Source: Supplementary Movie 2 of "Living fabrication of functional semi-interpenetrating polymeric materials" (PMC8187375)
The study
The authors enclose engineered E. coli in cross-linked chitosan microcapsules. The bacteria carry a circuit designed to make some of them lyse at high local density and release protein monomers. Monomers carry SpyTags or SpyCatchers, which can bond covalently to each other. The authors ask whether this can build a second polymer inside the capsule.

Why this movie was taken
It shows capsules holding a mix of two MC4100Z1 strains, one making a two-SpyTag monomer fused to mCherry (T2-mCherry), the other a three-SpyCatcher monomer (C3), so the tags are compatible. A separate movie shows the control, in which C3 is replaced by a SpyTag monomer. Capsules are in M9 medium with 1 mM IPTG (inducer) at 37 °C, on an inverted fluorescence microscope with a 10x objective. The round objects are capsules; red is mCherry, apparently overlaid on a transmitted-light image. Single field; printed clock from 00:00 to 48:00 hours, 145 frames (about 20 min apart if evenly spaced). No scale bar is seen in the supplied frames.

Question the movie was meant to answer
How does the mCherry signal change over time, and how is it distributed between the capsules and the surrounding medium?

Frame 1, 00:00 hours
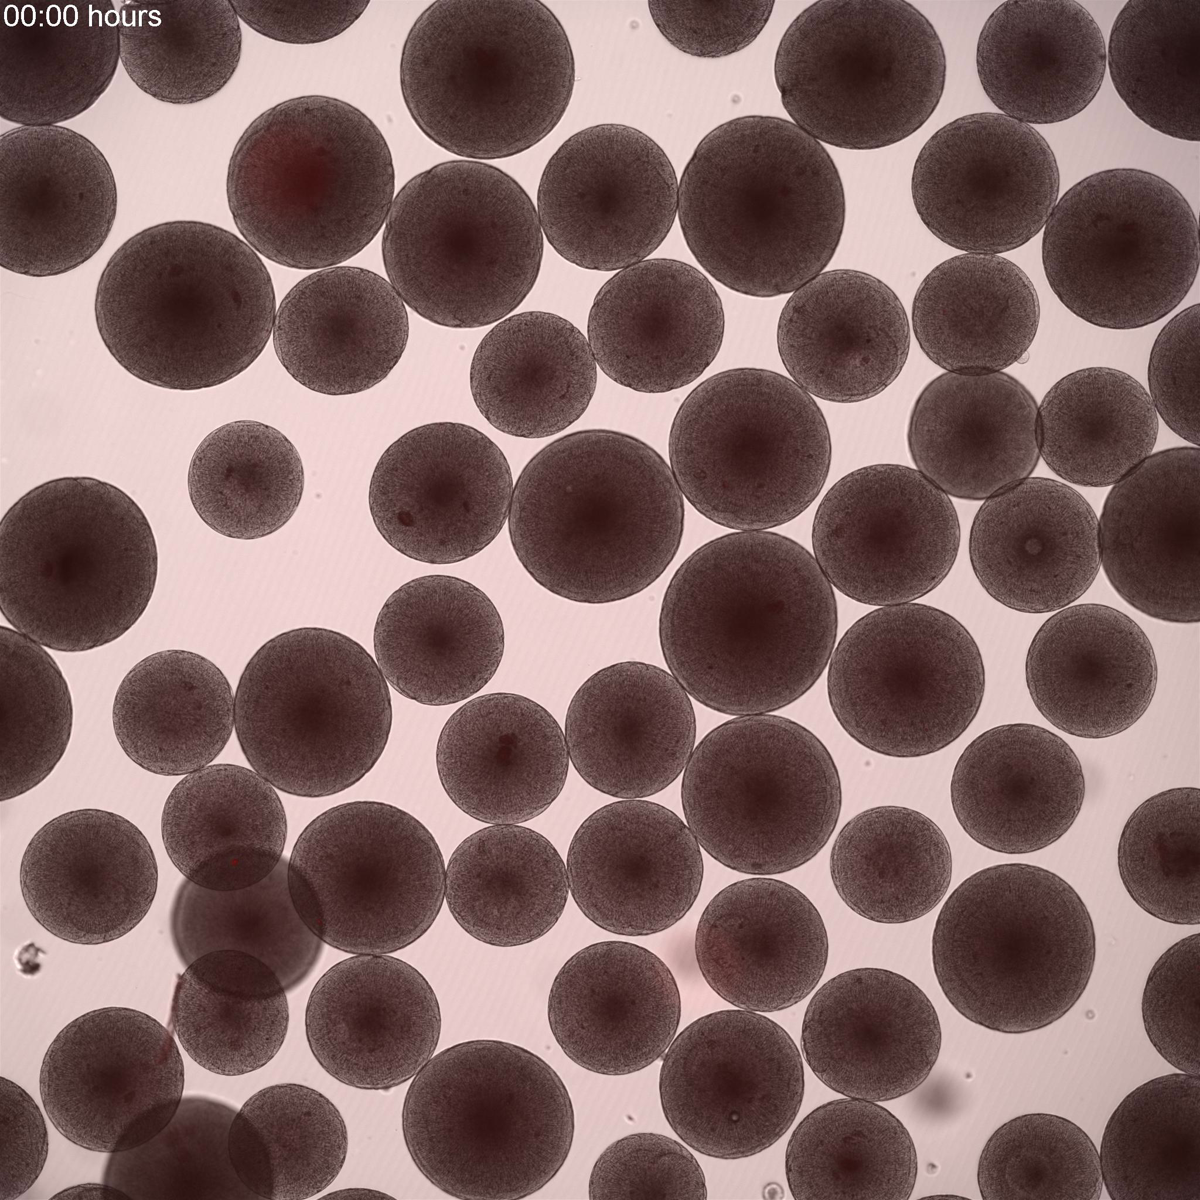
Each capsule is a small culture chamber, a cross-linked chitosan mesh that should hold the *E. coli* while nutrients and IPTG diffuse in from the medium. Two strains share it: one makes T2-mCherry, the other C3. As the cells divide and crowd, their circuit should lyse a fraction of them, spilling monomers into the mesh while survivors regrow. A SpyCatcher forms a spontaneous isopeptide bond with a SpyTag, so the three-armed C3 and two-armed T2 could link into a branched network threaded through the chitosan. Free monomers should diffuse out: chitosan capsules of this type release the proteins of self-lysing *E. coli* into the medium [PMC9256712]. A network should stay. The movie therefore asks where mCherry builds up. mCherry alone cannot separate protein still inside cells from released or cross-linked protein.

At the start, the population has accumulated little mCherry: nearly all capsules are dark and finely granular, with only a weak central tint, and the medium carries no more tint than the capsule margins. One capsule already holds a diffuse off-centre mCherry patch, and a second, blurred one lies in the gap beside another capsule, outside its rim. These are probably early expressing clusters or fluorescent debris. The granularity and darkness probably come mostly from light scattered by the polymer, since single bacteria are not resolved at 10x. The capsules are round with intact edges and vary in size, so each probably began with a different number of cells.

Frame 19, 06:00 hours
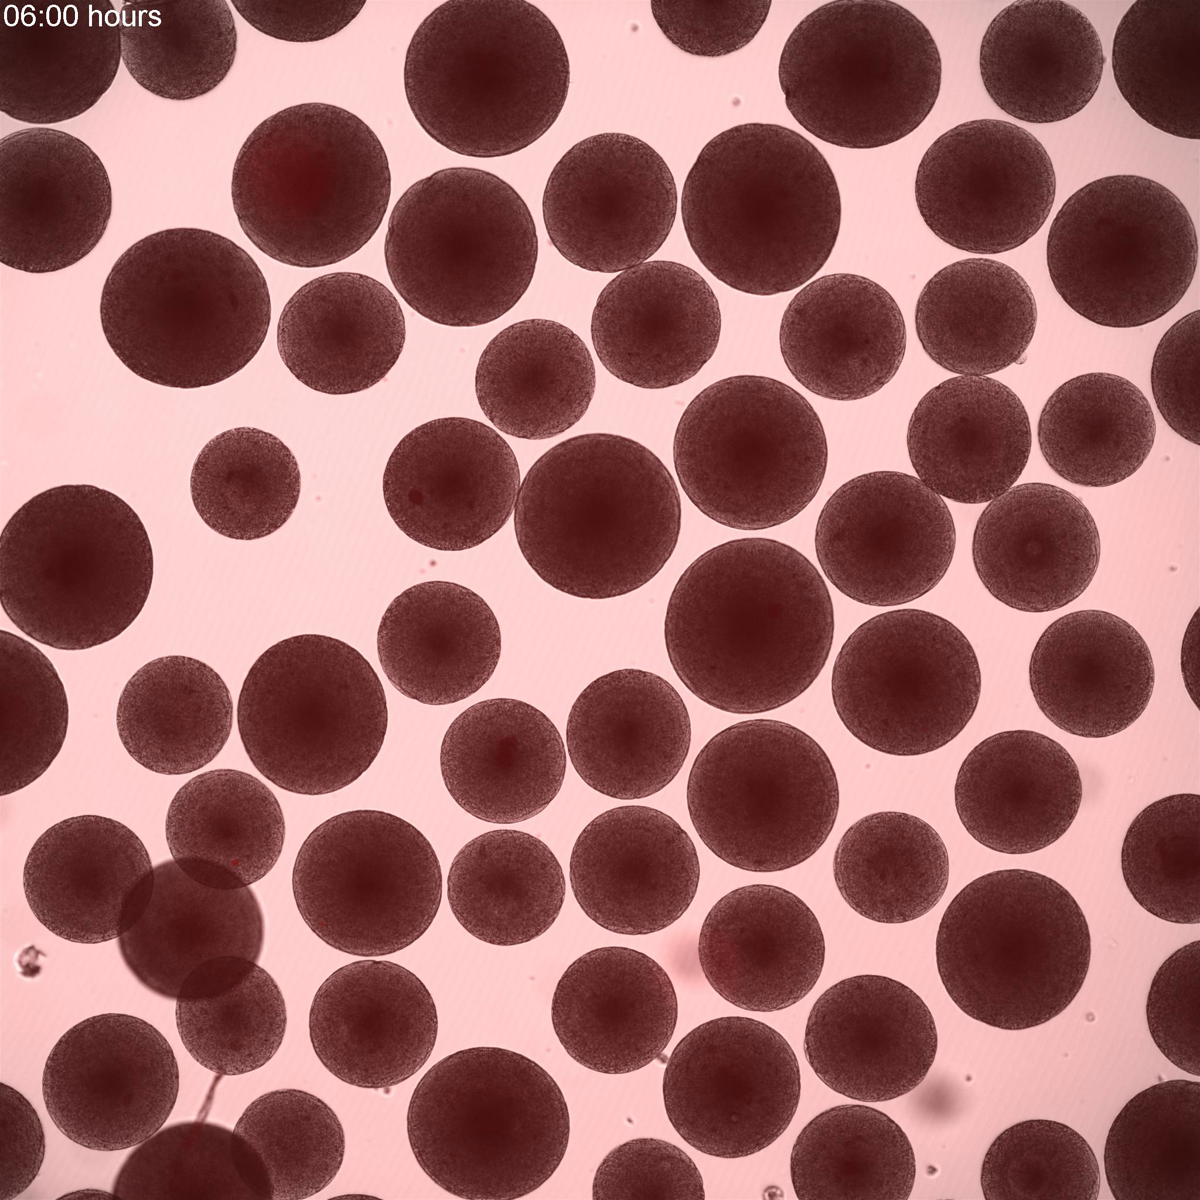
The culture begins to make mCherry, but the rise is not confined to the capsules. The signal stays flat for over an hour, turns up at about 2 hours and climbs to 6 hours in essentially every capsule. That lag fits IPTG entry, cell growth and mCherry maturation. The compact foci rise with their surroundings, and the early patch keeps the same excess over its own capsule, so neither behaves like a colony growing much faster than the rest.

The medium gains as much tint as the capsules over the same hours. Near the field edge, where the background is dim enough to read, it is slightly stronger than in neighbouring capsules at 6 hours and is not concentrated around their rims. Some cells have probably lysed and unlinked monomer is diffusing out, though a field-wide rise in background fluorescence would look similar. Elsewhere, the bright medium reaches the display ceiling from about 4 hours and can no longer report mCherry.

The capsules contract by about 5% in diameter, opening gaps between neighbours, and darken in transmitted light. More than half of this, about 3%, comes in the first two hours, before mCherry rises. Chitosan swells and shrinks with pH and its charge [PMC11767700], so the early part is probably the mesh equilibrating with its medium, with growing cells perhaps adding to it later. None of this yet shows that T2 and C3 have cross-linked.

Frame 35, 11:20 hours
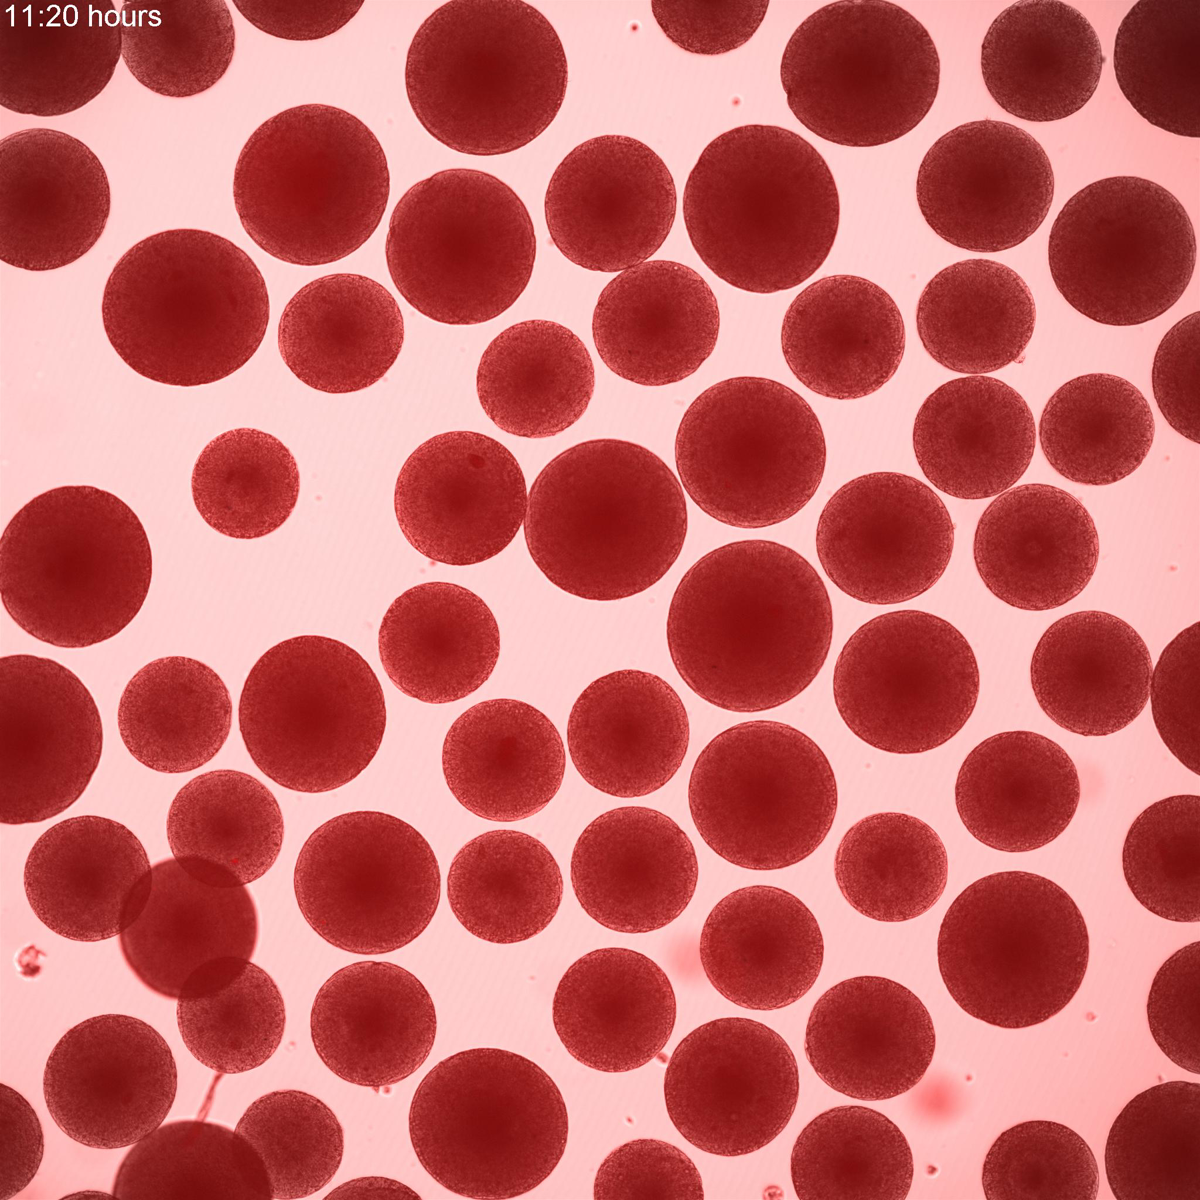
MCherry is now accumulating fast. The rise is modest until about 8:40, then steepens, with the largest gain after 10:20. More cells, more protein per cell and continuing mCherry maturation probably all contribute. Small and large capsules brighten together, so the response is shared by the population; the dimmer ones toward the corners probably reflect uneven illumination.

The early patch and several foci lose their excess as their surroundings catch up, so the signal becomes even across each capsule. Either cells have filled the mesh, or released monomer has spread. In one loose capsule the dark focus changes position repeatedly as the capsule rolls, so the bacteria need not have migrated.

The strong contrast between capsules and medium does not show retention, because most medium already sits at the display ceiling. Where it could still be read, at the dim field edge until about 8 hours, the medium was at least as strong as the capsules beside it. Dark particles lying in the medium also gain as much mCherry signal as the capsules through 11:20, although they could bind the protein. Continued release into the medium is therefore plausible, with a general background rise the main alternative. The capsules shrink another 2% or so.

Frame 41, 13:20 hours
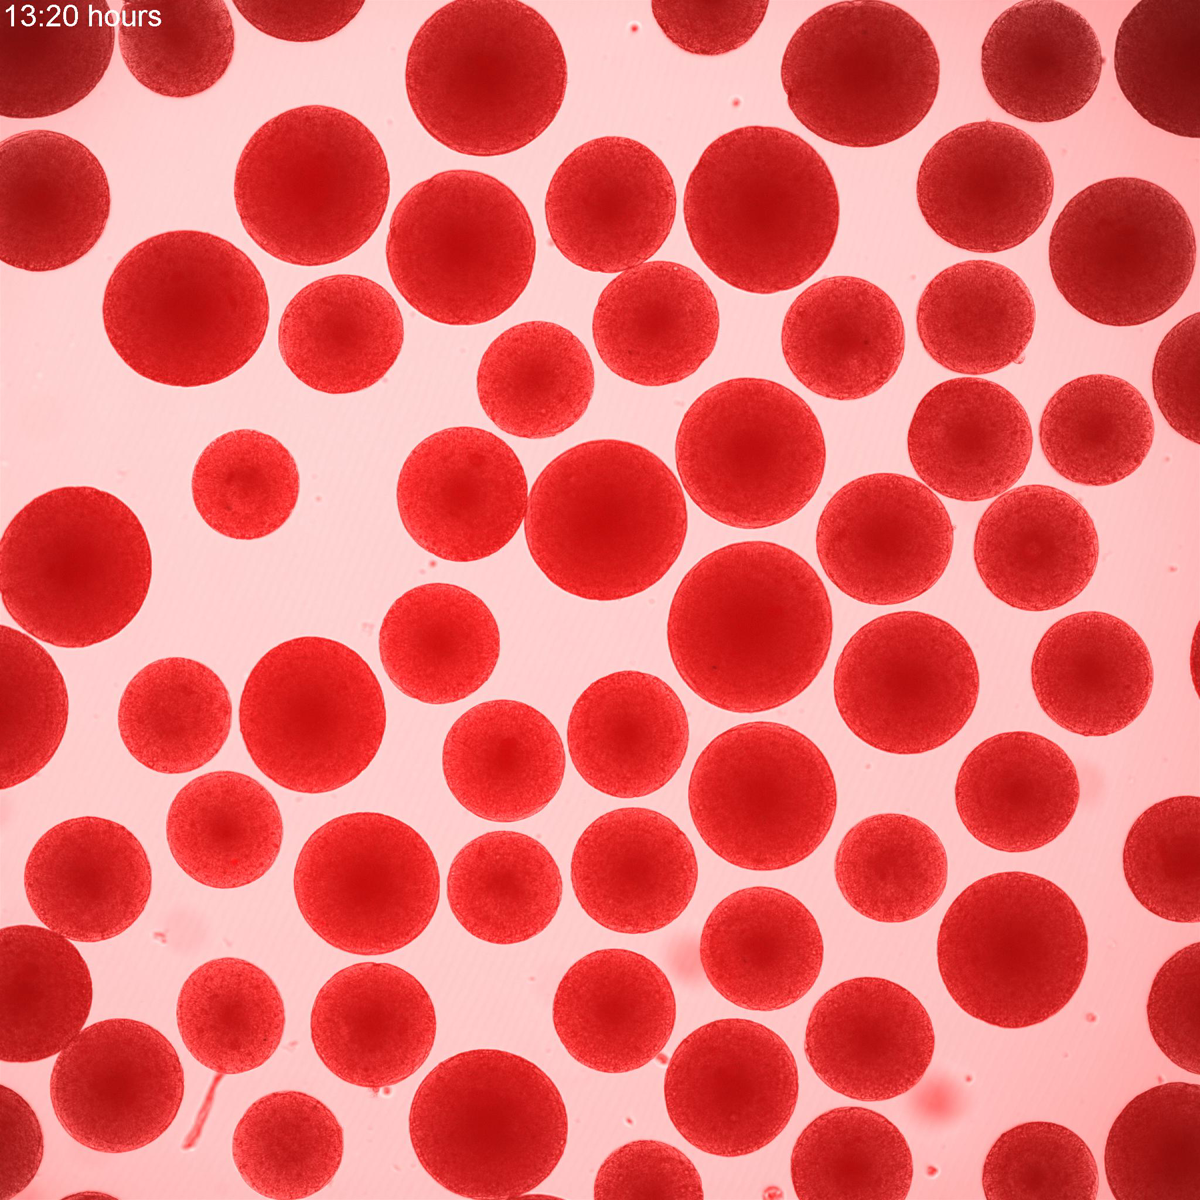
MCherry accumulates at its fastest rate so far and almost continuously in every capsule, with no plateau by 13:20. The cells are probably still making protein while earlier mCherry finishes maturing. No capsule dims or pulses, so there is no sign of a synchronous lysis that empties it. Lysis of only a fraction of cells, with survivors continuing to produce, would fit, but individual lysis is not resolved.

The signal reaches the capsule margins, where it is now slightly stronger than at the centre, and larger capsules are no brighter than small ones. A dense capsule that kept its mCherry inside would be expected to look strongest along its longest light path. This pattern may instead mean that the opaque polymer hides signal at the centre, that nutrients favour cells near the surface, or that fluorescent medium adds to the margins.

The capsules still shrink, but only by about half a percent, so contraction has slowed sharply while mCherry climbs.

The medium cannot be judged: it is at the display ceiling, and dark particles within it redden about as strongly as the capsules. Retention and cross-linking both remain unproven. The loose overlapping capsules shift position late in the interval, probably by passive drift.

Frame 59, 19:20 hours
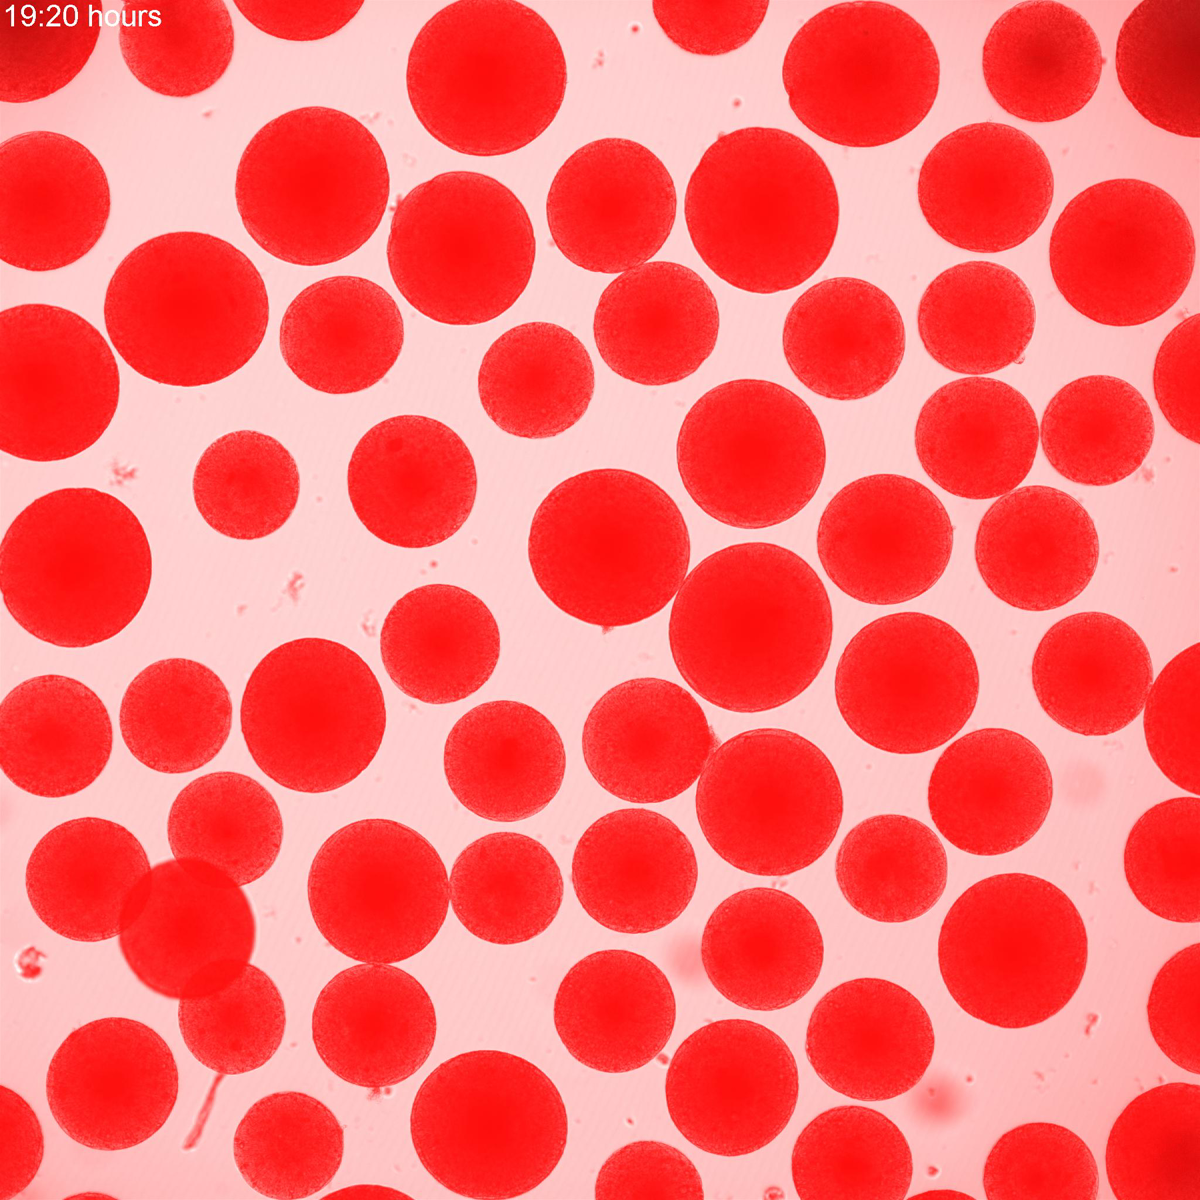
The culture keeps adding T2-mCherry. The signal climbs steeply to about 16 hours, by which time most capsules have reached the display ceiling; their uniform brightness is saturation, not a plateau. The dimmer corner capsules, still below the ceiling, keep brightening through 19:20, at roughly a steady rate after 16 hours that is slower than before. Accumulation (new synthesis, maturation or both) has therefore probably slowed but not stopped.

No unsaturated capsule loses signal and none changes shape, so emptying by mass lysis is not evident; a partial loss in saturated capsules would be hidden. The capsules shrink by about another 1% in diameter, so the mesh is still tightening slowly. Partial lysis with regrowth remains compatible, but unseen.

The medium offers no test of retention, because it is also at the display ceiling and would look the same with or without more released monomer. Small irregular clumps become more common between capsules, particularly from about 17:20; they may be escaped bacteria or shed material. More of the loose capsules now shift about, probably by passive drift.

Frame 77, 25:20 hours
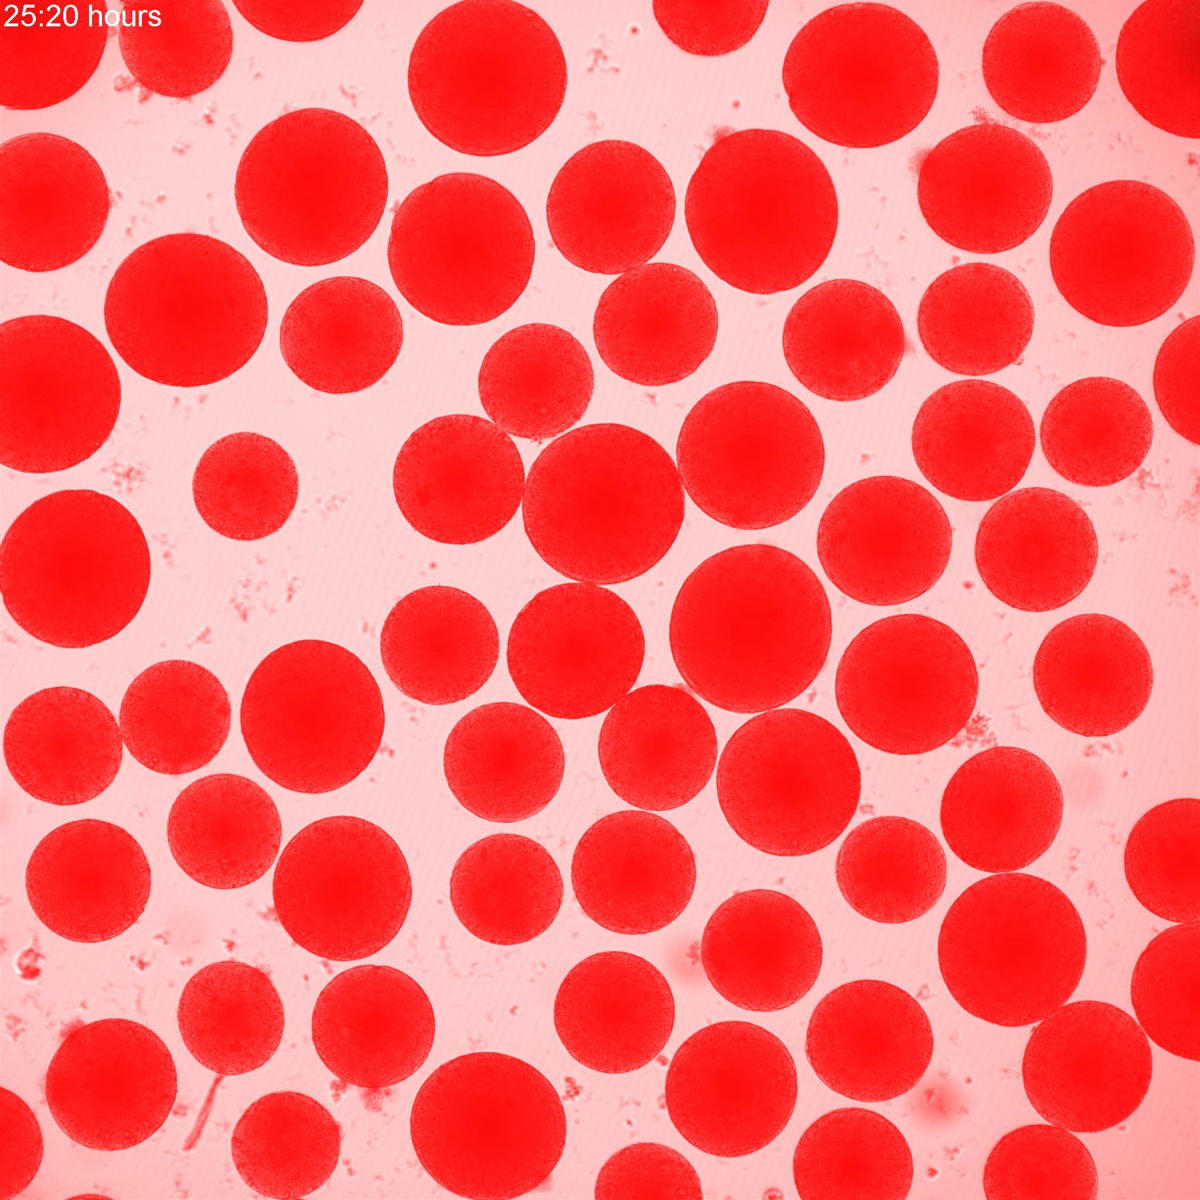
The bacteria are still adding T2-mCherry, or finishing its maturation, well past 19 hours: the dimmest corner capsules, the only ones clearly below the display ceiling, brighten steadily until they almost reach it by 25:20. They show no plateau before they do. In the other capsules, saturation hides any further gain or loss. No capsule visibly breaks, and contraction comes to an end at about 24 hours, roughly 9% below the starting diameter. If a second network is forming inside, it causes no abrupt change in capsule size.

Outside, small clumps multiply about fourfold, with the steepest rise around 21 to 24 hours, both in the open medium and against capsule edges. Several stay in place and enlarge, which favours escaped bacteria growing as aggregates, although settling debris could look similar. Related capsules also let a small fraction of *E. coli* escape [PMC9256712]. Containment of cells is therefore probably imperfect. The medium's own mCherry remains unreadable at the display ceiling, so it neither supports nor excludes leakage.

Loose capsules touch, separate and regroup, so cross-linking, if present, is not visibly gluing them together; their movement is probably passive drift.

